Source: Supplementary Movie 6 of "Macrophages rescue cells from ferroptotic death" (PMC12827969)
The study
The authors induce ferroptosis, an iron-dependent cell death marked by lipid peroxidation, in cultured human cell lines, and test whether macrophages added afterwards affect what happens to the cells. Ferroptosis is induced with RSL3, which blocks the enzyme GPX4.

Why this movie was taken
It is a comparison condition in the live-imaging set, which also has RSL3 alone and RSL3 plus macrophages. BeWo cells (human choriocarcinoma) are pretreated with RSL3 for 1 h, washed, then given ferrostatin-1 (Fer1), a ferroptosis inhibitor used as a control. The caption lists no macrophages. Single panel, IncuCyte time-lapse, transmitted-light view; no fluorescent marker is stated for this movie. The printed clock runs from 0 to 1 d 1 h 30 min, with about 35 distinct frames. The methods call the addition of Fer1 time 0; whether the clock starts exactly then is not stated. Scale bar 400 µm; field 1.75 x 1.29 mm.

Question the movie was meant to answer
How do the shape, surface and number of RSL3-pretreated BeWo cells behave over about a day in Fer1?

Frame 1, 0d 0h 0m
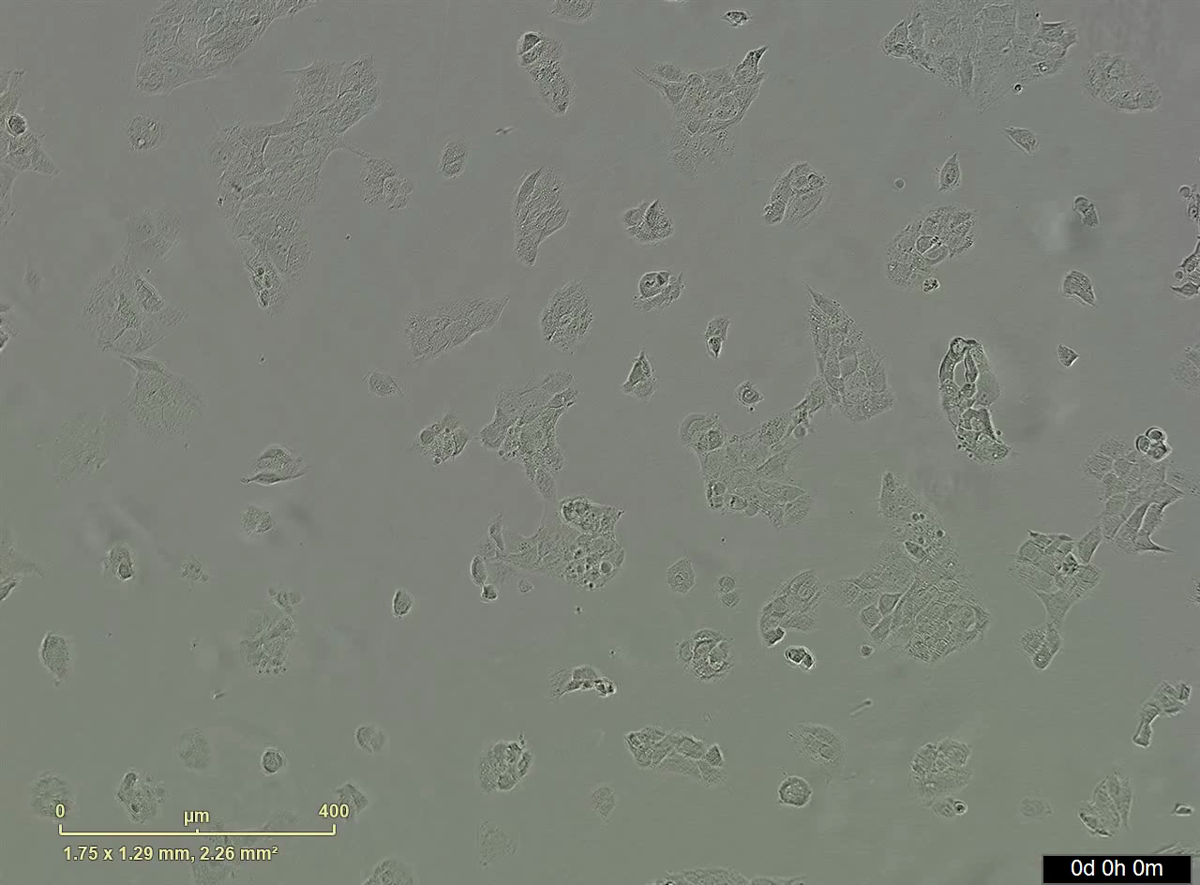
BeWo cells are choriocarcinoma trophoblasts that grow as cohesive epithelial islands, and here they form flat colonies of a few to several dozen cells, with scattered singles and wide bare plastic between them. Like other cells, they carry polyunsaturated phospholipids that iron-driven radical chemistry can oxidise. GPX4 normally uses glutathione to reduce those lipid peroxides to harmless alcohols. RSL3 binds GPX4 covalently, so washing it out probably does not restore the enzyme at once; recovery should need newly made protein. Ferrostatin-1 works downstream, trapping the radicals that propagate peroxidation, so the movie asks whether cells with crippled GPX4 stay intact when that chain reaction is held in check.

After the 1 h pretreatment, most cells still look alive: they are spread, angular and joined at visible borders, and many colonies have thin, low-contrast margins pressed to the substrate. In other work, ferroptotic cells round, swell and balloon as the membrane fails, and that is not widespread here. A minority are rounded or refractile, including a small cluster perched on a colony edge, and some islands hold vacuole-like inclusions. These could be early injury, mitosis, loosely attached cells or ordinary BeWo variation; transmitted light alone cannot show lipid peroxidation or settle which.

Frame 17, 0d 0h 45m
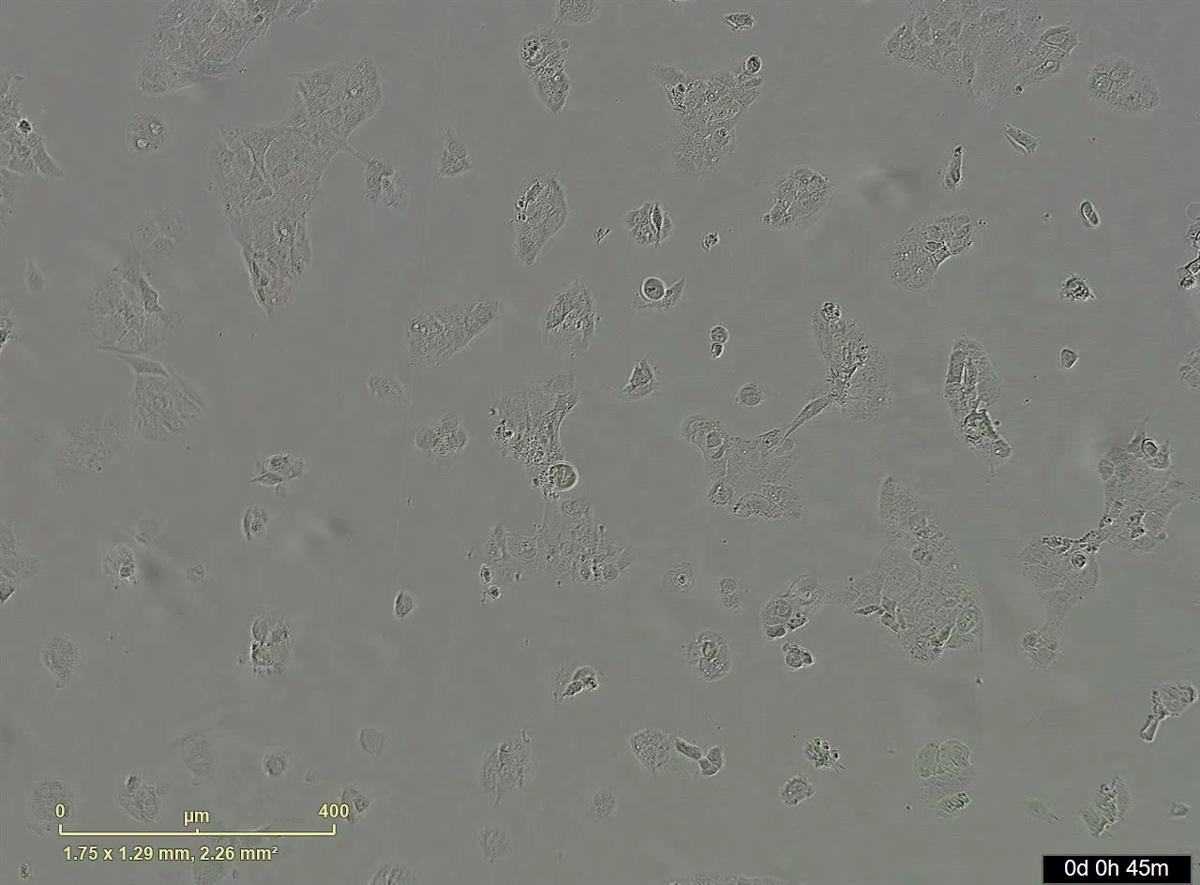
Most BeWo islands stay attached and hold their footprint over these 45 minutes, but a subset of their cells has changed shape and surface. In the pointed central-right island and the two joined islands near the right edge, cells that had smooth, angular borders are now crumpled and granular, and a lone polygonal cell nearby has become rough and knobbly. A few others are round, including a large one with a smooth bubble on a mid-field colony. These cells were probably damaged before Fer1 acted, since a radical trap can stop new peroxidation but cannot reseal a failed membrane. Contraction, apoptosis or, for smooth round cells, mitosis remain possible.

Neighbouring cells still behave as living epithelium. A spindle-shaped cell now stretches between two islands, and the ring-shaped island has narrowed its central gap to a slit, suggesting working actin and adhesion. The injury is patchy so far, with no colony-wide ballooning.

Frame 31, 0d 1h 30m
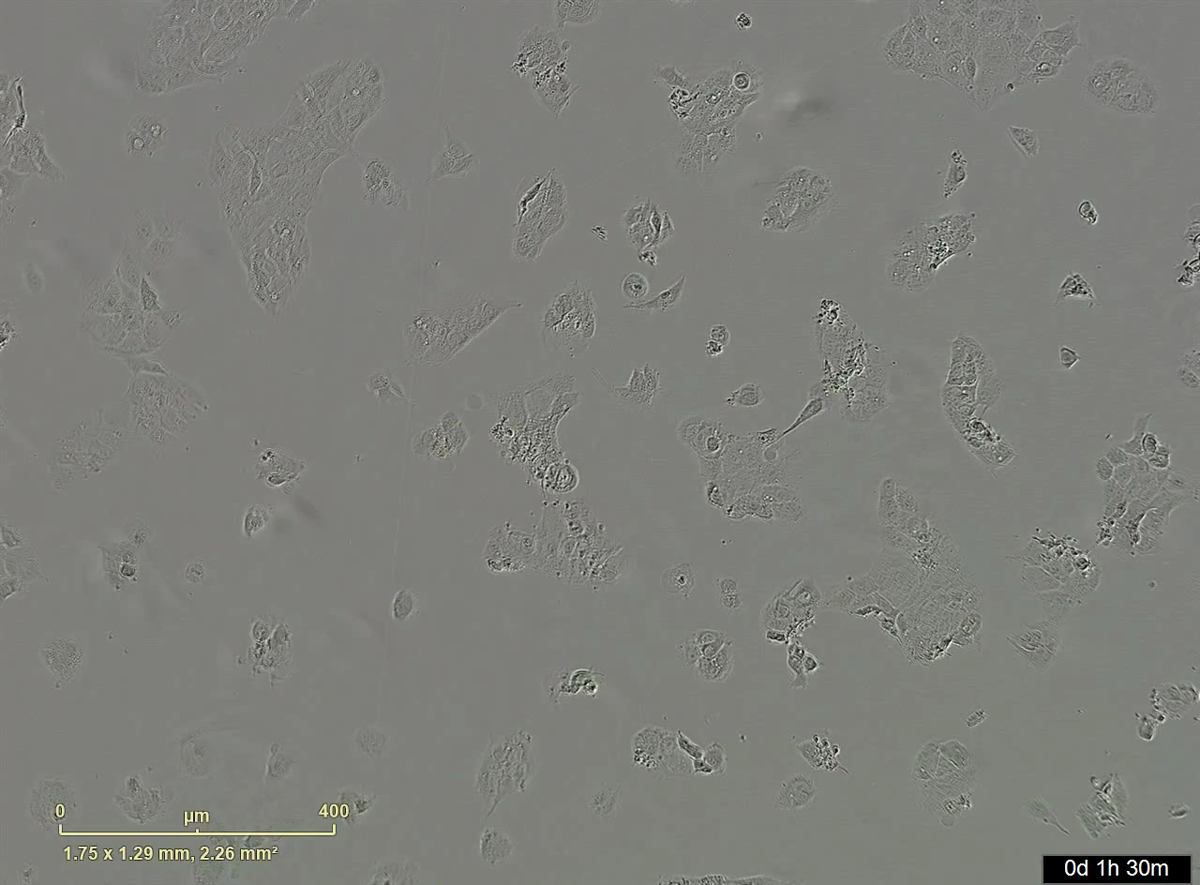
The culture is splitting into two fates: already injured cells break down in place while their neighbours keep moving and spreading. In the pointed central-right island and the colony just above it, a few cells whose borders were still traceable are now coarse, granular debris-like patches, yet adjoining cells stay flat and attached. This confined damage fits cells committed before Fer1 took hold, with the trapped radicals probably limiting further peroxidation, although apoptosis could look similar and nothing here measures lipid oxidation.

Other cells show working actin and adhesion. The slit in the elongated island at right has closed, the island left of centre has drawn out a pointed protrusion, and a round cell mid-field has parted from a neighbour that is now stretched. The two joined islands near the right edge have separated, with roughened cells where they met. The lone knobbly cell I called probably damaged has spread into a flatter triangle, so it may well be alive.

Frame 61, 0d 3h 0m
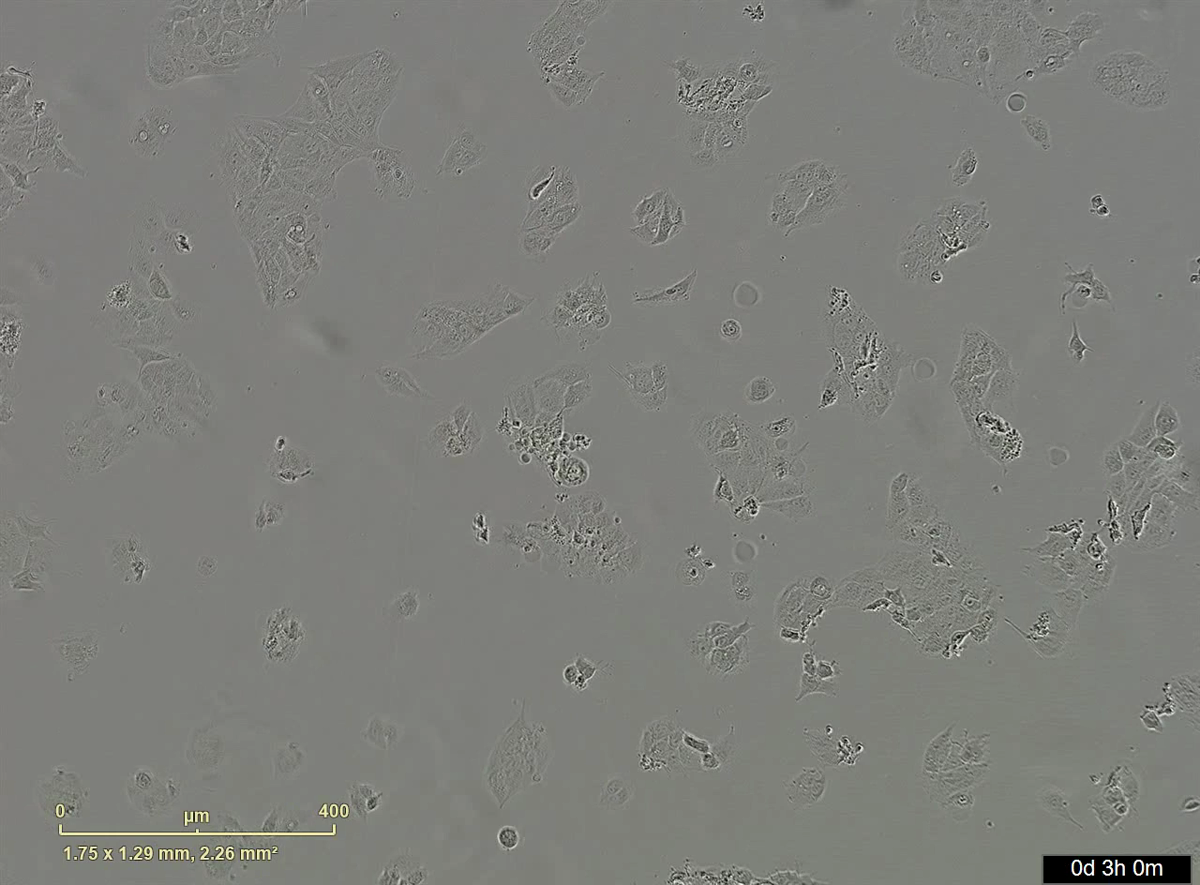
BeWo injury is deepening inside particular colonies, while cells at other margins keep crawling. At the lower end of the elongated island at right, granular cells have become a larger refractile clump, with grape-like blebs at the tip by 3 h, while the upper cells stay flat and joined. The mid-field colony with the large bubbled cell has likewise broken up into beads, although that cell itself stays round and whole. Blebbing implies that membrane has come away from the cortex, in late ferroptosis or apoptosis; Fer1 probably came too late for these cells. The spindle cell bridging two islands was still stretched at 2 h 15 min, but by 3 h only a ragged, granular body is left against the pointed central-right island, so it probably let go and recoiled as an injured cell. The round mid-field cell left its stretched neighbour and the surface by 2 h 15 min. Several pale, smooth discs newly present at 3 h could be swollen ghosts of dead cells or merely floating objects.

Surviving cells still remodel. The lone triangular cell I doubted has become a branched form, possibly two cells, and the small one below it has grown tapered processes. The large left-hand island, which began with only a thin process to a neighbouring cluster, now meets it in broader contact.

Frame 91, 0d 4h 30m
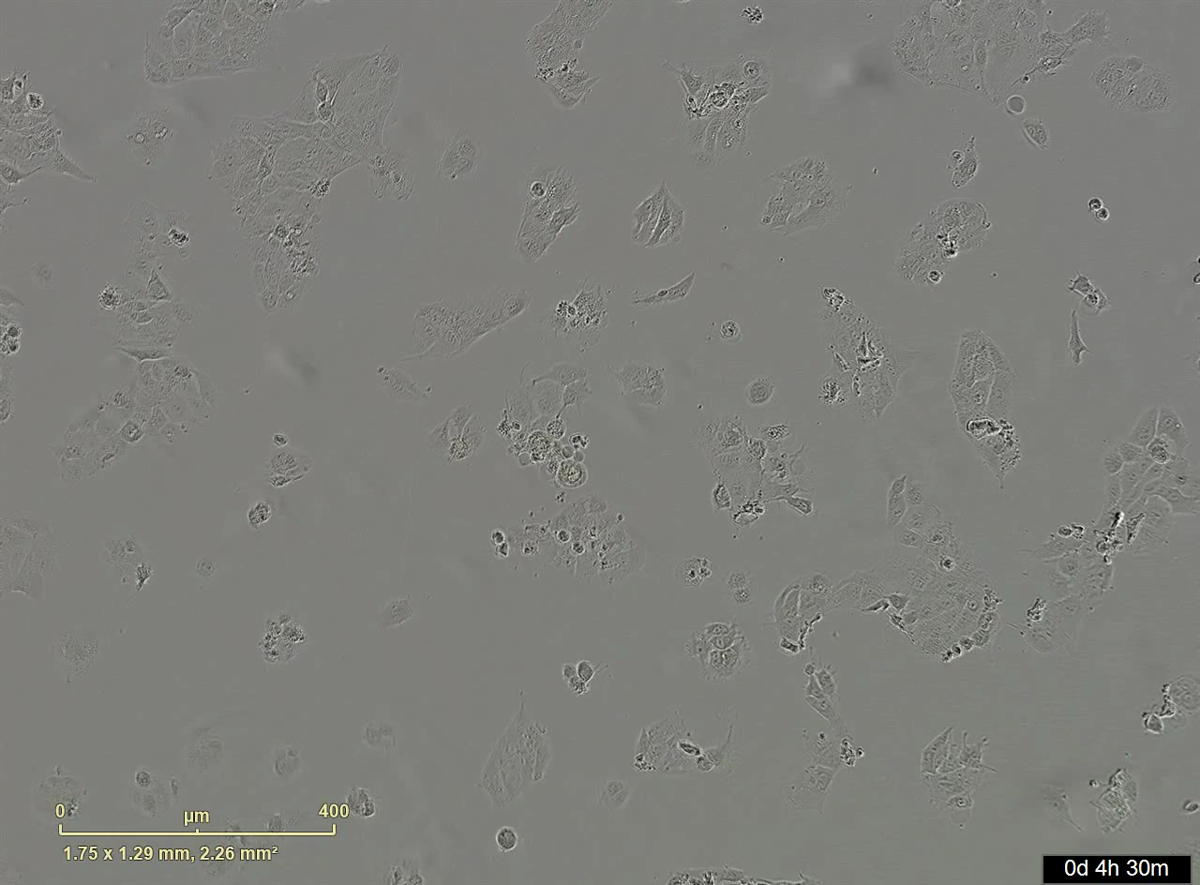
BeWo injury has now reached cells that looked sound for hours. In the lower limb of the large left-hand island, one margin was only slightly rough at 3 h 45 min, but by 4 h 30 min a cluster of several cells there is granular and beaded beside neighbours that remain flat. Late loss weakens my view that every dying cell was already visibly damaged before Fer1 acted. Peroxidation may have continued in some cells, earlier membrane damage may have emerged slowly, or another death route may be involved.

Elsewhere, cells injured earlier condense from ragged patches into compact beads, notably in the mid-field colonies, while living neighbours move around them. In the elongated island at right, a thin pointed margin now extends beyond the blebbed clump. Below the large right-hand island, a small group has stretched into a chain toward cells that have themselves joined up. The small tapered cell has lengthened, but the branched form above it has contracted.

Most pale discs had gone by 3 h 45 min and were probably drifting. One, about 26 µm across, stays put beside the top right island, so it is more likely an attached body, perhaps a ghost.

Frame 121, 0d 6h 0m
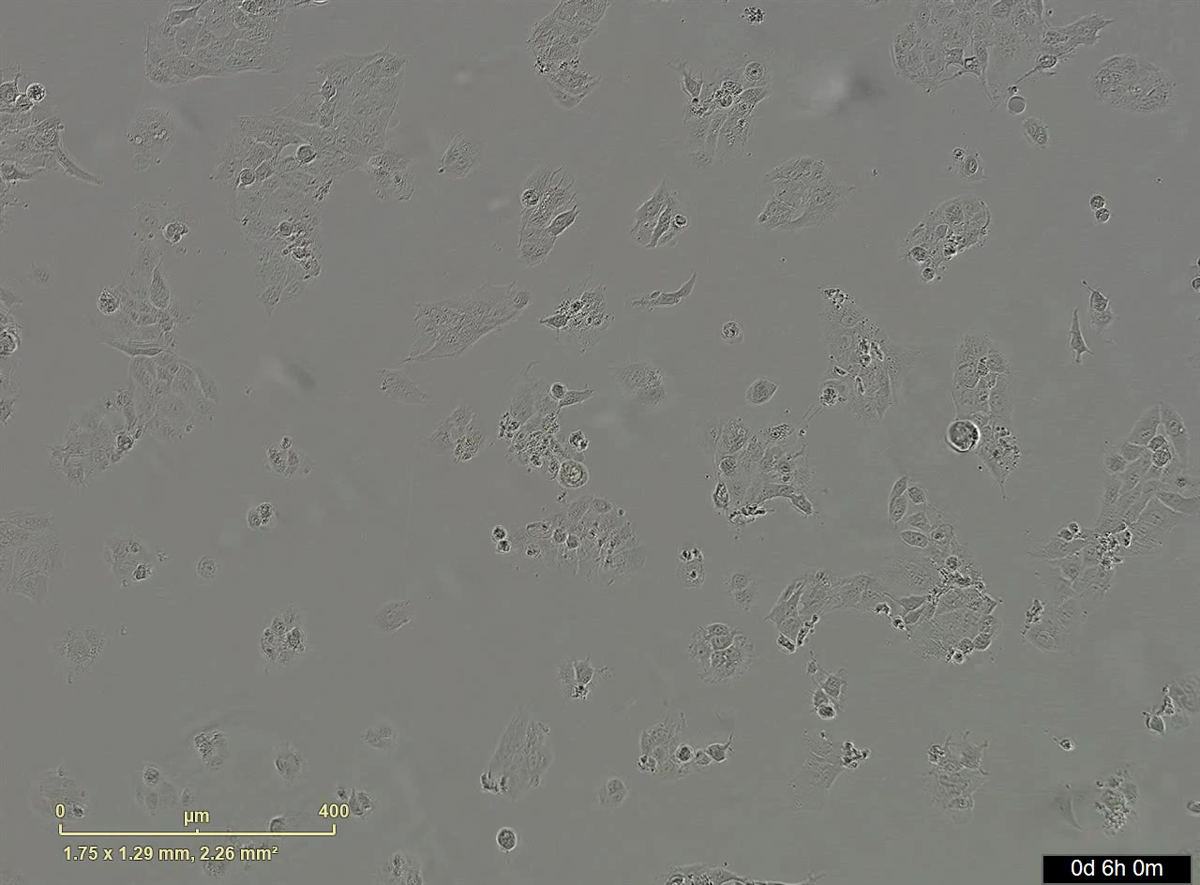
BeWo cells are now failing in more than one way, with swelling joining the granular collapse. In the elongated island at right, part of the refractile clump rounded into a smooth sphere by 5 h 15 min, then widened further to roughly 50 µm by 6 h beside the remaining beads. Water entering through a leaky membrane would produce such ballooning, as late ferroptosis does in other work; a blister or several fused cells could look alike, and mitosis is unlikely at this size.

In the large right-hand island, the sheet drew into folds converging on one point within 45 minutes, leaving a granular band between flatter cells by 6 h. Dying or contracting cells probably tugged on attached neighbours. The chain below it has snapped, its upper cells recoiling into a compact group, so that bridge was temporary.

Survivors remain motile: the rounded trio at lower mid-field has become spiky and partly spread, and the branched form has reshaped into a tapered cell. Fer1 has neither stopped all loss nor allowed colony-wide death.

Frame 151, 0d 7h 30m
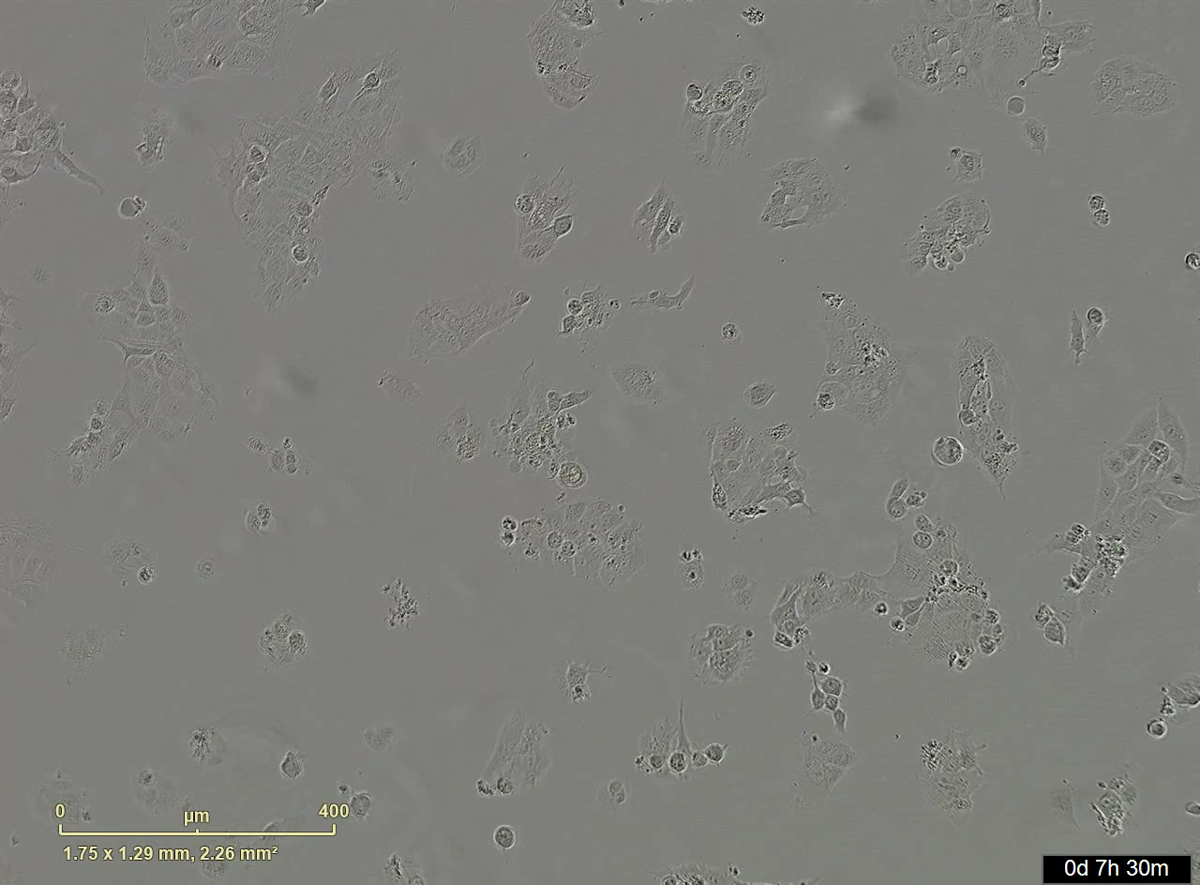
BeWo cells are still dying one by one, while others nearby appear to divide. In the left half of the field, a lone flat cell rounded up by 6 h 45 min and by 7 h 30 min had broken into beads. This contraction and fragmentation resembles apoptosis more than simple ballooning, though a late ferroptotic cell could also end in pieces. The large sphere beside the elongated island has parted from it without visibly bursting, shrinking slightly and losing contrast, perhaps as membrane failure lets its contents escape. The island itself is opening along a granular seam.

In the large left-hand island, a smooth round cell about 27 µm wide at 6 h gave way to two similar, adjoining flat cells by 6 h 45 min, and another round cell with a dark central band stands there by 7 h 30 min. Rounding followed by two equal, spread cells fits mitosis, so some survivors are probably cycling. The beaded cells of that island's lower limb have instead drawn into a few round bodies among neighbours that stayed flat, which looks like dead material condensing. The spiky lower group is flatter at its margin but keeps a granular clump, so only part of it is clearly viable. The branched-then-tapered cell has withdrawn its process and rounded, which could precede either death or division.

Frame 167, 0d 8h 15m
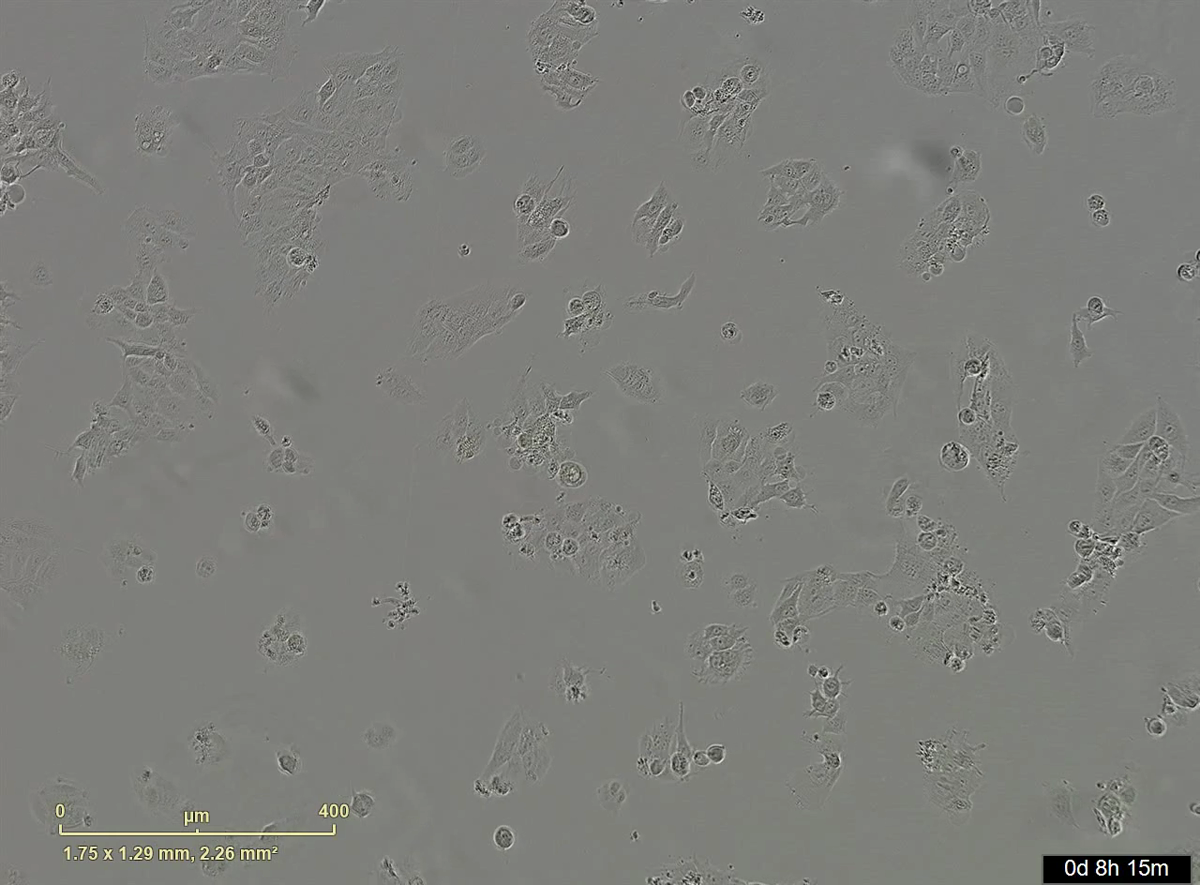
BeWo cells show little new death over this interval, and at least one survivor has probably divided. In the top-centre colony, a cell that stood as a smooth sphere about 23 µm wide at 7 h 30 min is now two equal, smooth bodies side by side. In the large left-hand island, two adjoining bodies likewise replace the round cell with a dark band. Fragmentation would be expected to give uneven beads, so division fits better, although no chromosome marker confirms it.

Other survivors reshape through contraction and adhesion. The small island near the top right of centre has drawn in its broad thin margin and become angular, with its cell borders easier to trace, suggesting actomyosin tension acting through intact junctions. To its right, a round cell beside a spindle cell has put out processes and now touches it. The lower limb of the large left-hand island keeps a round body and granular remnants beside flat cells.

The bead cluster left by the lone cell that rounded up has opened into branching strings, which fits late apoptotic fragmentation but does not prove it. In the elongated island, the seam remains open, and a cell at its upper end now looks rounded and refractile. The large sphere has shrunk only slightly and stays sharply outlined, close to the island again, so my suggestion that its contents were leaking out is weaker.

